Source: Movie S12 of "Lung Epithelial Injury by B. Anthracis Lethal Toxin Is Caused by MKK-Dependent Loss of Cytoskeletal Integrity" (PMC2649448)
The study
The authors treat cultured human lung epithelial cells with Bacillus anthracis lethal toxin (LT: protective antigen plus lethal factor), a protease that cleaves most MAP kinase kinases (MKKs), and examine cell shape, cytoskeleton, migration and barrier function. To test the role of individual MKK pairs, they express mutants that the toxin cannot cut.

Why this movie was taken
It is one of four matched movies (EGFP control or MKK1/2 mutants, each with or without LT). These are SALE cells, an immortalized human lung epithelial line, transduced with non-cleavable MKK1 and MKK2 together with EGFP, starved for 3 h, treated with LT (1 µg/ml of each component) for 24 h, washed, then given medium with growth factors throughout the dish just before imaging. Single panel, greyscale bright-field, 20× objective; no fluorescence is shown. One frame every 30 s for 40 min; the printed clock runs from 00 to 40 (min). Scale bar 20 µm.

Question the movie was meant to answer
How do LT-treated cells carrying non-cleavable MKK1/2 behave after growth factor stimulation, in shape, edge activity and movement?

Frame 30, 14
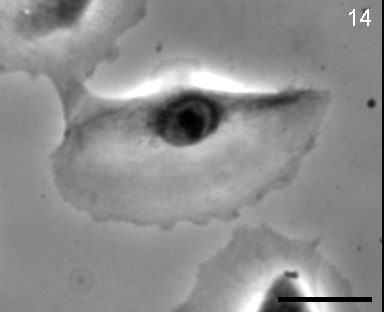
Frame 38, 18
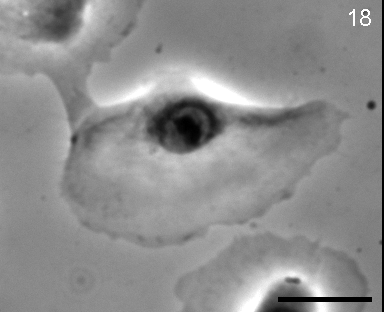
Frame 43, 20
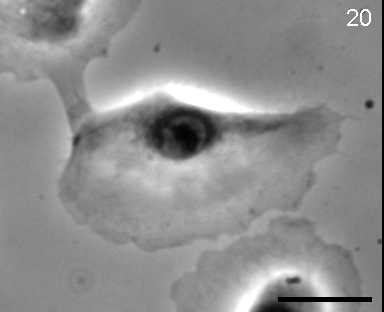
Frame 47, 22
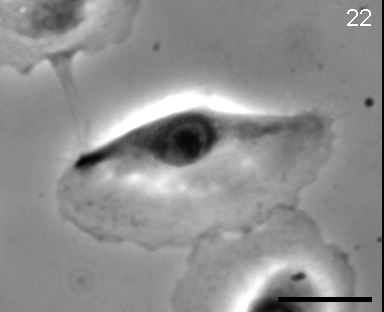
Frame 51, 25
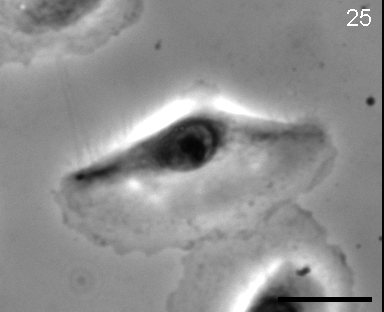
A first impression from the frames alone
The lasting second front grows mainly by creeping sideways along the contractile edge, while the narrow first veil fails: possible threshold and spreading switch of edge state. Seen: the first veil stays narrow, hardly widens between frames 30 and 38, then narrows to a peak and withdraws. The second veil widens from about 18 µm at frame 61 to 31 µm at frame 71 while gaining only about 1 µm backward. Its ends form hooked lobes that overhang the remaining concave arcs, and rapid outward extension comes only after about frame 76. Inference: protrusive and contractile edge may be competing states whose boundary moves along the margin, so a veil may need to exceed a certain width, or meet low enough tension, before it takes over. This would describe how a rear becomes a front.

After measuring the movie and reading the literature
New cell flap spreads sideways along rear edge
In one lung cell, one of two thin flaps that formed on the taut back edge lasted, and it widened mainly by moving sideways along that edge; its early width was no different from that of the flap that failed, so the proposed width threshold is not supported.

A crawling lung cell has ruffling edge in front and a taut, concave arc behind. This movie shows two flaps born on that arc; one fails, one lasts. Everything below is two flaps in one cell. No marker or tension measurement exists, and the one threshold test possible came out against the idea.

The sideways growth is real. With stage wander of up to 3 um removed, the lasting flap starts as a speck at frame 48 and is 17.7 um wide at frame 61 and 31.1 um at frame 71. Its ends travel along the arc at 2.0 and 1.4 um/min. Its apex gains 0.6 um by hand and 1.7 um by automatic trace, and its flanks advance at about 0.5 um/min. The methods disagree on the ratio but agree that widening dominates. A halo kymograph shows a V opening from one point: the arc is overrun from the flap's ends rather than lost at once. Outward growth then quickens to 1.1-1.5 um/min after frame 77.

Three results count against the original account. The flap also grew outward before frame 61. The first flap was not narrow from the start: both went from about 4 to 10 um in their first three minutes, so early width did not predict fate. And the halo gap of the first flap nearly doubled between frames 30 and 37, before closing by frame 44.

What did differ is the setting. Between frames 46 and 47 the left corner came away from its neighbour, moving about 5 um; the lasting flap appears one frame later. The lower neighbour was touched at frames 44-46. Tension relief and contact response are each known to favour new fronts. One coincidence cannot separate them, and the first flap arose with neither. Cause is untested.

Nor is this a completed reversal: the nucleus slows from 0.95 to 0.13 um/min yet never turns back.

Of five other movies none shows the takeover. S11 begins a rear flap just before it ends, measured by eye only.

The source paper's Figure 5C is one still of this cell; Figures 4 and S5 add no edge tracking, and the text reports only restored leading-edge formation and motility. Moving boundaries, stalling and critical size are established in theory, and tension-limited second fronts in neutrophils. What remains is one measured example. To go further, cut anchors in many isolated cells carrying myosin and Rac reporters.

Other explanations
Trigger alternatives to anchor release (40%): 
1) Contact with the lower cell (contact inhibition), about 30%: contact at about f44-46, flap at f48. Against: a flap also formed at f23 before contact, and the lamellae overlap rather than plainly collapse. 
2) Spontaneous or growth-factor-driven protrusion independent of both, about 20%: the first flap shows the rear can protrude anyway. Against: only the flap after f47 lasted. 
3) Width threshold (critical size), about 10%: the first stalled near 10 um and the second passed it. Against: equal widths over the first 3 min; n = 2; confounded by release and contact. 

Alternatives for the kinematics: 
4) Ordinary outward growth at the flanks seen side-on, about 15%: flanks do advance at about 0.5 um/min. Against: ends move 3-4 times faster, along the arc, and form hooks. 
5) Cell flattening dimming the halo, about 5%: would mimic the V. Against: the rim itself moves. 
6) Stage drift, <1%: registered out.

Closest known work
Nearest: PMC4900667 (opened, passages): membrane tension prevents expansion of a front and formation of secondary fronts in neutrophils. Same: tension relief would permit a second, expanding front. Differs: no tracking along a contractile arc; here tension is unmeasured. 
PMC5746273 (opened): theory; a bistable front has an unstable critical radius (larger grows, smaller shrinks) and pins in concave domains. Same as the proposed threshold; no cell edge data. 
PMC3480592 (opened): wave-pinning; a large enough local pulse launches a front that stalls. 
PMC7380942 (opened): Rac/RhoA antagonism and waves linking front and rear. 
PMC4398973 (opened): hemocyte contact inhibition; retraction precedes new protrusion away from the partner. Differs: here the retracting corner left a different neighbour. 
PMC8595366 (opened): optogenetic stimulation of neutrophil rears gives failed, transient and full reversals, limited by myosin II. 
Left as new: only this one example, with the end, flank and apex speeds of a flap invading a concave rear arc.

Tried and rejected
Stage drift: real, up to 3 um, removed. Early width as predictor of fate: not supported. Apex gain of 0.6 um (hand) is within about one reading error; the trace gives 1.7 um, so the ratio of sideways to outward speed is uncertain. First ray detector noisy near halo and replaced by a minimum-cost trace. Apex percentile picked up noise. Halo thresholds leak into the dim right side for the second flap, so not used there. Automatic size of the S11 flap returned wrong objects and is discarded; its widths are by eye, not stage-corrected. My earlier statement that the nucleus stalls is corrected: it slows but continues. Tension and exact contact time could not be measured.

